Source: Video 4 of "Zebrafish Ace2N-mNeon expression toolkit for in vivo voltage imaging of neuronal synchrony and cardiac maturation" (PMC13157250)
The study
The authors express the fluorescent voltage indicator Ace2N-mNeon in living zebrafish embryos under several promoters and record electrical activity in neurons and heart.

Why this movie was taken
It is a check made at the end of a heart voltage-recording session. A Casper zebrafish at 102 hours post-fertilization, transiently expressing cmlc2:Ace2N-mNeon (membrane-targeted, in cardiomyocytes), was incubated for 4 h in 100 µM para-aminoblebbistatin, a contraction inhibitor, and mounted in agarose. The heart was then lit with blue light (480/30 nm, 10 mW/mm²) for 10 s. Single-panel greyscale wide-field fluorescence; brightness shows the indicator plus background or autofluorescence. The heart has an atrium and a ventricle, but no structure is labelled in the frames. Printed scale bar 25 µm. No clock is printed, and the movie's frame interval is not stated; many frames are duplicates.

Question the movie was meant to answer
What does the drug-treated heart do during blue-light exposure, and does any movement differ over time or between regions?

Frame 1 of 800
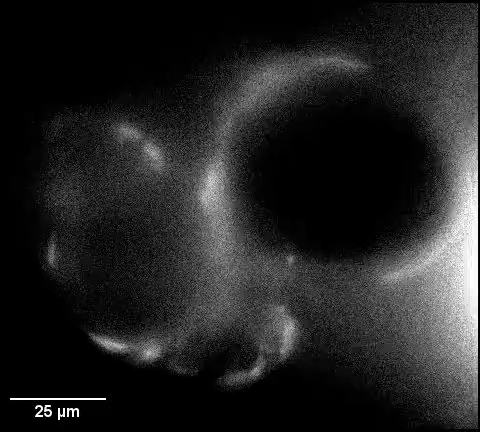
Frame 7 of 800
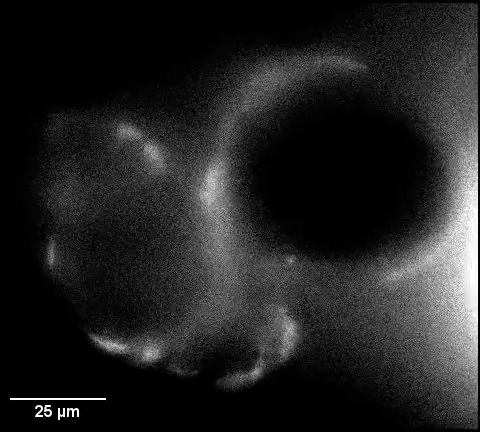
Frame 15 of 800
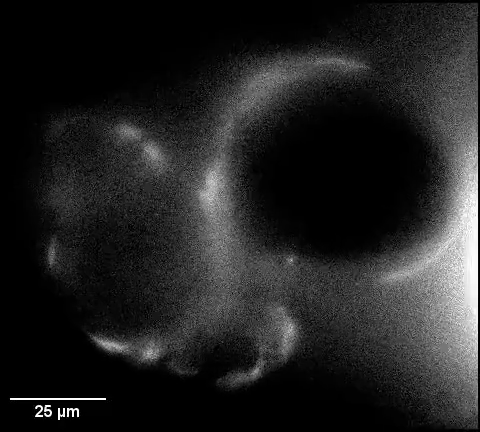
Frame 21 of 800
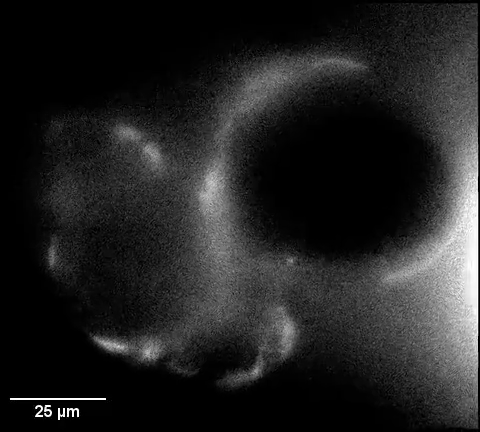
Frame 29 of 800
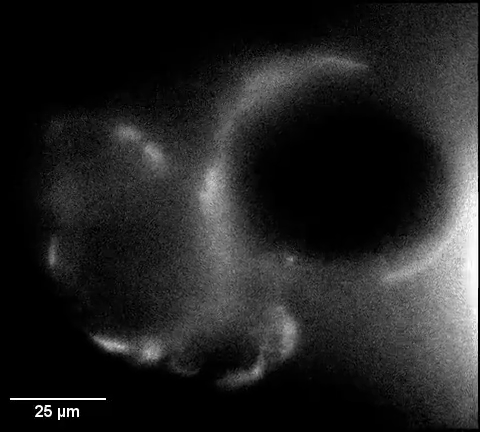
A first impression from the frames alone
Ventricular contraction grows about fourfold while beat interval and atrium-to-ventricle delay stay fixed. Seen: inward wall strokes grow in the kymograph from barely resolved to large and regular. Ventricular narrowing rises from about 0.7 to about 3 µm, while atrial indicator dips stay 28 frames apart and the ventricle follows after about the same delay. Inference: force per action potential is rising downstream of pacing and conduction. Loss of myosin inhibition during blue light fits, and so does the authors' title. The background drug is chosen for photostability, so the cause is not obvious: drug photochemistry, a larger calcium transient, or wash-out and escape unrelated to light remain possible.

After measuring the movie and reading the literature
Blue light exposure: drug-stilled fish heart regains strength
In one zebrafish larva treated with a myosin-blocking drug, the heart's squeeze grew about fourfold over 28 beats of blue-light exposure while its electrical rhythm and the delay between its chambers hardly changed; that light caused the growth was not tested.

What would prove the cause is missing: there is no dark interval, dose series, vehicle heart, calcium signal or second 102 hpf heart. The repeat that could be tested failed, since 0 of 2 other restoration movies show the large ramp. What follows is one heart.

That heart is electrically active throughout. Atrial fluorescence dips recur every 27.9 frames (SD 0.22, 29 onsets), and the ventricle follows 8-9.6 frames later without a steady trend. What changes is movement. Between opposing walls, which cancels whole-body shifts, the beat-locked change in ventricular height grows from 3.3 to 15.3 pixels over seven windows, against 0.6-1.8 pixels at control periods. Flow-based area shortening rises from 1.4% to 6.1%, almost linearly and without levelling off. The same measure on the quiescent 4 dpf movie averages 0.04% (SD 0.94%), so only the first values here approach noise.

Growth is a trend, not strictly beat by beat: 14 of 18 late steps rise. It remains clear after frame 250 (7 to 16 pixels, rho 0.97), when early scene movement and brightening have passed. Deliberate blur cuts measured stroke by at most 23%. The first reader's fourfold growth is therefore right. Its use of the atrium purely as an electrical reference is not: the right atrial wall also grows by tracking, although the arc tip grows little and flow at that wall shows no clear trend.

In the 48 hpf movie, 1 of 3 sites rises about 15% and two do not; the 25 hpf movie shows a sub-pixel 15% rise. Where those clips sit in the exposure is unknown.

The best explanation, inferred, is release of myosin from para-aminoblebbistatin by blue light. The paper says so, and recorded under weak 504 nm light to avoid it. The quiescent heart shows rhythm without shortening. The parent drug is inactivated by blue light in zebrafish heart imaging (PMC4161048), and washout takes hours (PMC11118826). Constant end-diastolic height argues against better filling, and a 0.8% rate change against substantial warming. Against it, this derivative was introduced as photostable at 480 nm in buffer (PMC4886532), and deepening optical dips leave an upstream change possible.

The paper reports that beating returns but not its time course: Fig. 5 has low-light voltage traces only, and the supplement adds no measurement. What is left as new is a per-beat time course for this drug in one heart: a new case of a known kind, useful to users of the drug, of modest biological novelty.

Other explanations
1. Body movement, focus or brightness change as the whole effect (about 5%). For: early scene shifts and ventricular brightening; blur alters measured stroke by up to about 23%. Against: opposing walls converge, growth is as clear after frame 250 (rho 0.97), flow agrees and is null in SD001.

2. Rising calcium transient or inotropy from light, heat or reactive oxygen (about 15-20% as main or co-cause). For: calcium not imaged; optical dips deepen. Against: rate changes only 0.8%, arguing against substantial warming or sympathetic drive; in PMC11118826 calcium falls as contraction returns, though over hours.

3. Passive washout or escape unrelated to light (about 5-10%). For: no dark control; pAB was topped up with only a drop 5 min before recording. Against: a several-fold change within 28 beats versus hours of reported washout.

4. Better filling as flow resumes (minor). Against: maximum height stays 216-218 px while the minimum falls from 213 to 202 px.

5. Change in pacing, conduction or action-potential duration. Rate and delay disfavour it. Atrial half-width is 7-9.5 frames, no lengthening; ventricular half-width is motion-contaminated and cannot settle it.

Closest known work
Nearest: PMC4161048 (passages opened). Zebrafish heart voltage/calcium imaging including a 102 hpf fish under blebbistatin; states blue illumination inactivates blebbistatin and uses 7 min dark to let it reperfuse. Same: organ, stage, light-sensitive block. Differs: parent compound; no amplitude time course in the passages read. Left as new: a per-beat time course for pAB with simultaneous rhythm and delay, in one heart.

PMC4886532 (opened): introduces pAB as photostable at 480±10 nm and shows it cuts larval heart contraction amplitude with little change in pulse rate. Differs: onset of block, not its loss; photostability is in tension with the proposed cause.

PMC11118826 (opened): pAB stops larval heart contraction with bradycardia and raised calcium; partial recovery over 4 h washout. Differs: hours; no light reversal found in the passages read.

PMC7264405, PMC5746517: abstracts only. PMC8733579: text search for blebbistatin, no match.

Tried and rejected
- "Each beat stronger than the last": rejected, 14 of 18 late steps rise.
- Single-wall tracking before frame 200: whole-scene shifts dominate; replaced by opposing-wall distance and area shortening.
- Focus or brightness as the source of the ramp: blur test lowers stroke at most from 16.7 to 12.9 px.
- Whole-atrium growth: narrowed; the right wall grows by tracking, the arc tip little, flow at the right wall shows no clear trend.
- Saturating exponential: no better than a line.
- Optical dip depth as action-potential amplitude: display offset and motion affect it.
- Seconds: not given. If one file frame is 10 ms (inference from 100 fps), the interval is about 0.28 s; if 800 frames span 10 s, 0.35 s.
- A-V delay step near frames 506-650: within sampling uncertainty.
- SD002/SD003 as negative controls: their time since light onset is unknown.
- SD001 as the same embryo: not established.

